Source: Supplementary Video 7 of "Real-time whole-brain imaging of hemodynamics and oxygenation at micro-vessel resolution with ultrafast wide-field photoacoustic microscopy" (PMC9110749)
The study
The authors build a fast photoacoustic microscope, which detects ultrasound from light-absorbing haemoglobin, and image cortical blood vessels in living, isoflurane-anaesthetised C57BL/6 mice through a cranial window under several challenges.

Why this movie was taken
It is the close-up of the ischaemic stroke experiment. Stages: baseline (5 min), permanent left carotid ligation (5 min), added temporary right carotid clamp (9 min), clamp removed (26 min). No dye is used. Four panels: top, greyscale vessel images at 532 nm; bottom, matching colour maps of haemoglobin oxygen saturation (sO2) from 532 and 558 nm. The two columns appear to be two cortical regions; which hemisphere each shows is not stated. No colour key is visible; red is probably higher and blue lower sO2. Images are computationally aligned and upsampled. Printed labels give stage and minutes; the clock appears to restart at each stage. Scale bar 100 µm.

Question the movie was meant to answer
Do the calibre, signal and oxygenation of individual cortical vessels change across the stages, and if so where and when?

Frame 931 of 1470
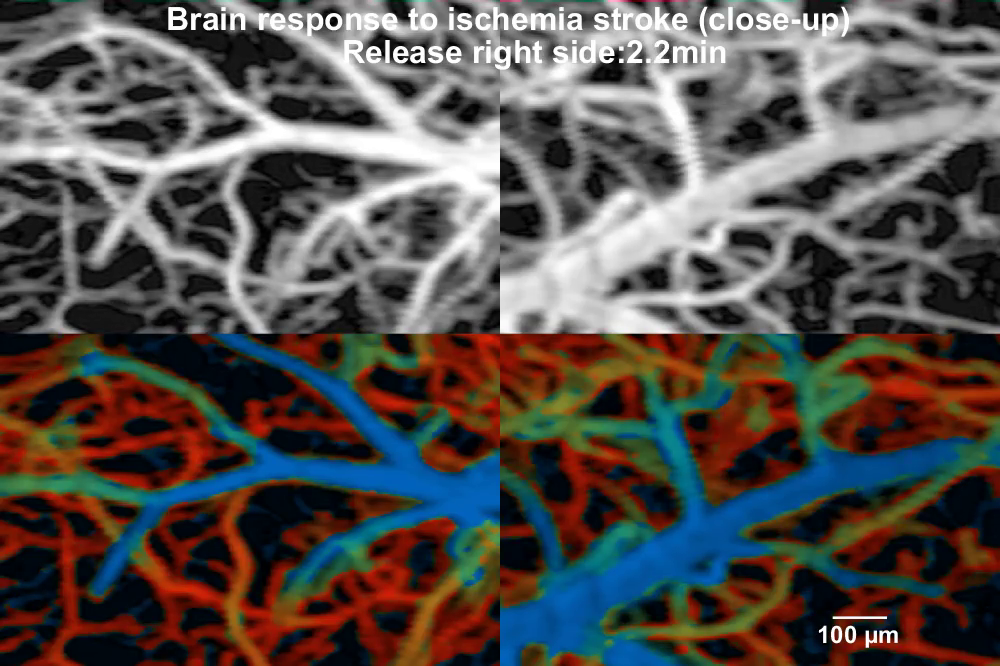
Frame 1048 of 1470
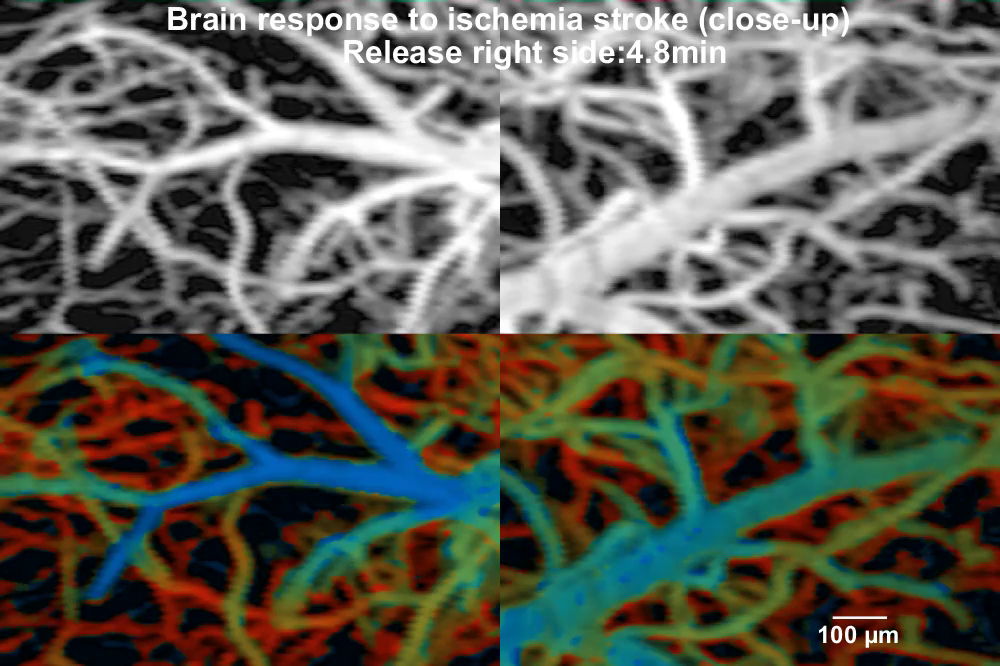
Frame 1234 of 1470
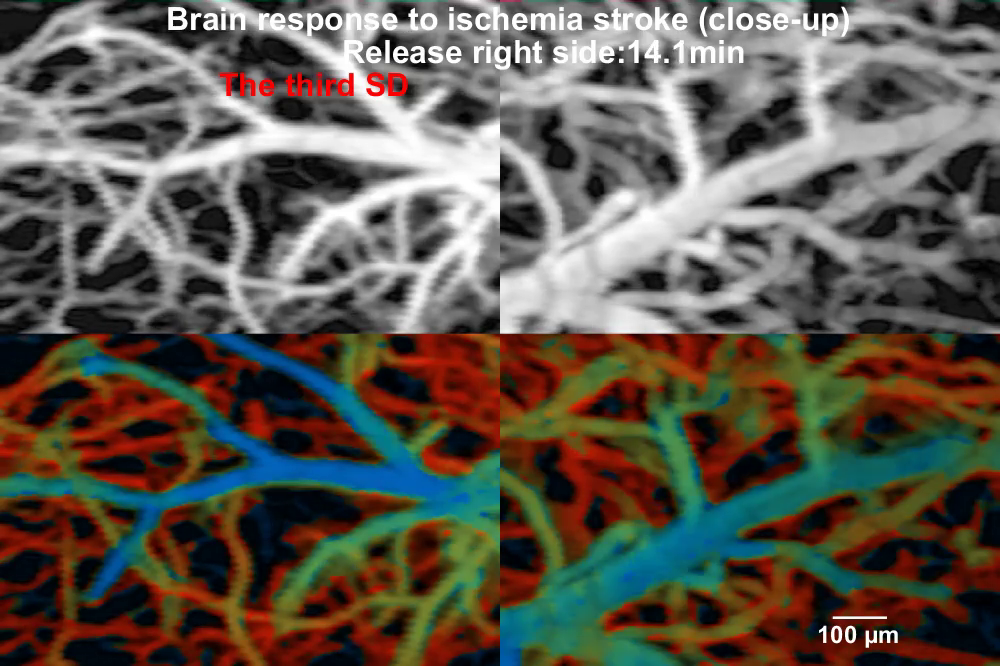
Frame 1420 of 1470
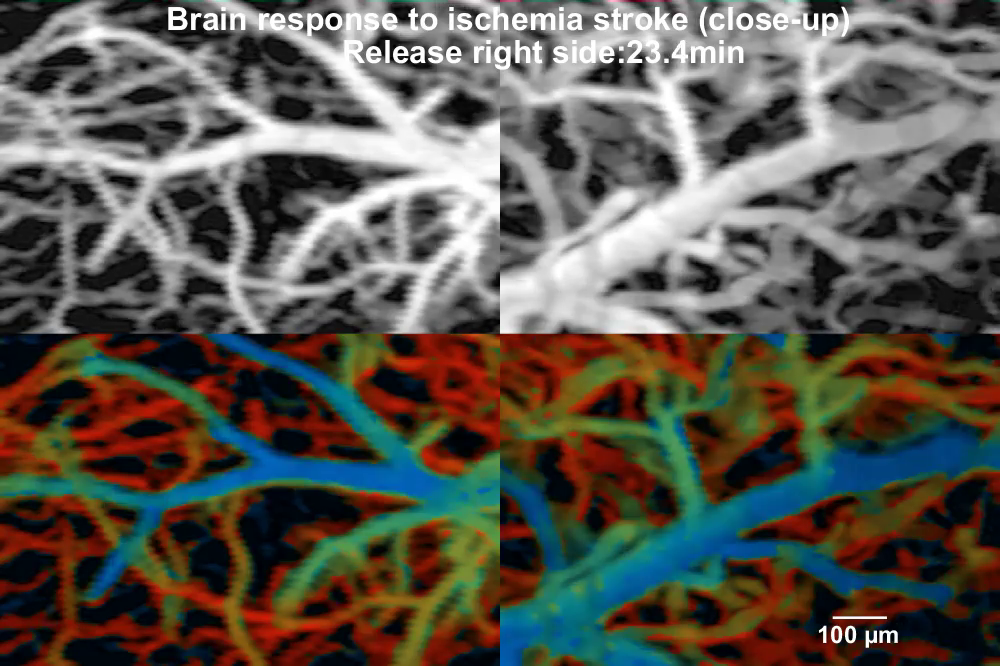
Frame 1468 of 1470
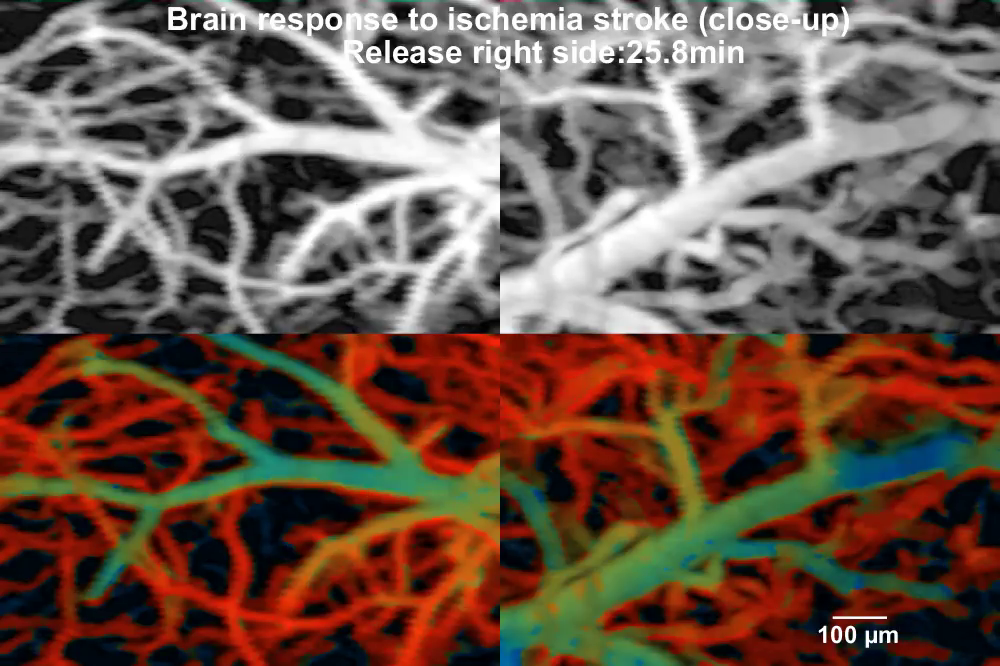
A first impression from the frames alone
Delayed loss of arterioles on the reperfused right side after oxygenation had returned to about baseline. Seen: trunk and tributaries read about baseline at 6.8-8.9 min, fall by 11 min, then from about 12.7 min the slender arterioles dim and do not regain clear continuous columns by 25.8 min. Trunk sO2 becomes very low again at 15.3 min. Inference: this resembles secondary hypoperfusion or no-reflow beginning well after recanalisation, on the side whose carotid was reopened. Pericyte or smooth-muscle constriction, plugging, swelling and focus loss remain possible.

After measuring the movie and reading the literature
Late spreading vessel change on the reperfused side
In one mouse, about 12.5 minutes after the right carotid artery was reopened, a lasting change passed over the right half of the cortex in one to two minutes: many vessels became dimmer and mostly broader, and some draining veins read poorly oxygenated until the end of the recording; its cause was not tested.

What is untested comes first: no electrical, flow or depth record exists here, so spreading depolarization (SD), low perfusion and loss of focus cannot be separated directly. The one test I could run on the leading idea, speed, went against it.

The first reader saw fine vessels on the right fade about 12.7 min after the right carotid was reopened and suggested delayed no-reflow. An abrupt, lasting change is there. In the close-up, 242 of 518 right vessel points dim by more than 10%, against 6 of 514 on the left. Of nine right vessels measured by hand, seven dim and broaden and two do not dim. The vessels are mostly still visible, and venous-looking ones are affected too, so this is not a loss of arterioles. The earlier colour fall at 11 min occurs in both hemispheres.

The whole-cortex view gives the same one-sided picture: 33 right vein segments turn newly blue and none on the left, and about two thirds of those pixels are still blue at the end. A measure that picks up the left hemisphere's SD episodes gives one right-sided episode, about 13-16.5 min after release. Recovery is mixed: the upstream trunk stays blue, while the downstream trunk and a tributary recover.

An unlabelled SD followed by lasting low perfusion is the best single explanation, at about even odds. It would account for sudden, one-sided, staggered onset and low venous oxygen; persistent constriction after SD is known, and carotid occlusion can evoke SD. Against it, estimated speeds are about 0.4-2.1 mm/min, below the paper's 2.56; vessels broaden; no brief constriction and recovery precedes the change; and the direction is inconsistent. Veins across the hemisphere turn blue medial to lateral (r 0.62), with no front-to-back order (r 0.09), while vessels inside the close-up change lateral first. Tissue swelling with defocus is the strongest rival: it predicts dim, broad vessels, though not the spared neighbours or the colour step at a tributary.

The source text places its five SDs on the left, and Fig. 5 and movies 8-10 show the left. Movie 6 plots the right-sided fall in vessel area. Fig. S9 could not be opened, so it may show more.

This is one event in one mouse. The pattern is seen; its cause is not established. A known kind of event in an apparently undescribed place is the most that can be claimed.

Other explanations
1. Swelling or depth shift with defocus, about 0.25 alone; may accompany SD. For: dimming with broadening in 7 of 7 affected vessels; slow spread. Against: 2 of 9 interleaved vessels do not dim; defocus does not readily explain venous colour stepping at a tributary junction. Not excluded.
2. Delayed no-reflow, plugging or constriction without a wave, about 0.13. For: persistent, after recanalisation. Against: 1-2 min onset across a hemisphere, columns still visible and red in the 2 fine vessels sampled.
3. New right-sided inflow or pressure loss, about 0.06. No clamp or pressure record for this stage. Against: clamping drove both hemispheres to the blue limit at once; here arrival is staggered.
4. Processing or display artefact, about 0.06. For: deep-learning upsampling, stabilisation, global sO2 jumps, saturation; a 7-12 min sham window also passed the fit criteria in both hemispheres (change/noise 2.8 L, 2.5 R). Against: 242/518 right versus 6/514 left points, in both views.
5. Crossing of the left third SD: disfavoured; right change starts about frame 1204-1210, the left drop rises from about 1234.

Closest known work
Nearest: PMC7416967 (opened), a model paper stating that after spreading depression pial arteries fall over minutes to a constricted state lasting over half an hour, with reduced flow, citing Chang 2010 (PMC2850576, not opened). Same: delayed, persistent vascular state. Differs: narrowing, no carotid reopening. PMC9259535 (opened): bilateral carotid occlusion in rats evokes spontaneous SD; SD flow response ends in long oligaemia. Differs: permanent occlusion, no reopened side. PMC9110749 (source, opened): brief left SDs. PMC3885400, PMC5751271, PMC11587771: abstracts only. Left as new: only the setting and vessel pattern, a one-sided lasting change on the recanalised side about 12.5 min after release, with neighbouring vessels spared. Searches were limited to open papers.

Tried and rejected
Vessel loss: columns persist. Arteriole-only effect: venous-looking vessels change too. Local precursor at 11 min: bilateral. Posterior-first vein sequence: rejected on counting. Plane-wave fits: weak (R2 0.36 and 0.22). Anterior origin: edge-limited. The persistent-step map barely detects brief left SDs (change/noise 1.4-1.9), so its left silence does not mean no left SD; the drop-based control was added for that. About 4 mm/min for the left third SD used a window ending mid-event and a slightly different scale, so it is not a fair speed control. Left colour is partly at its blue limit before the event, so colour laterality rests on the eligible left pixels. Baseline comparisons are limited because the mouse was removed for surgery. First script ran out of memory.

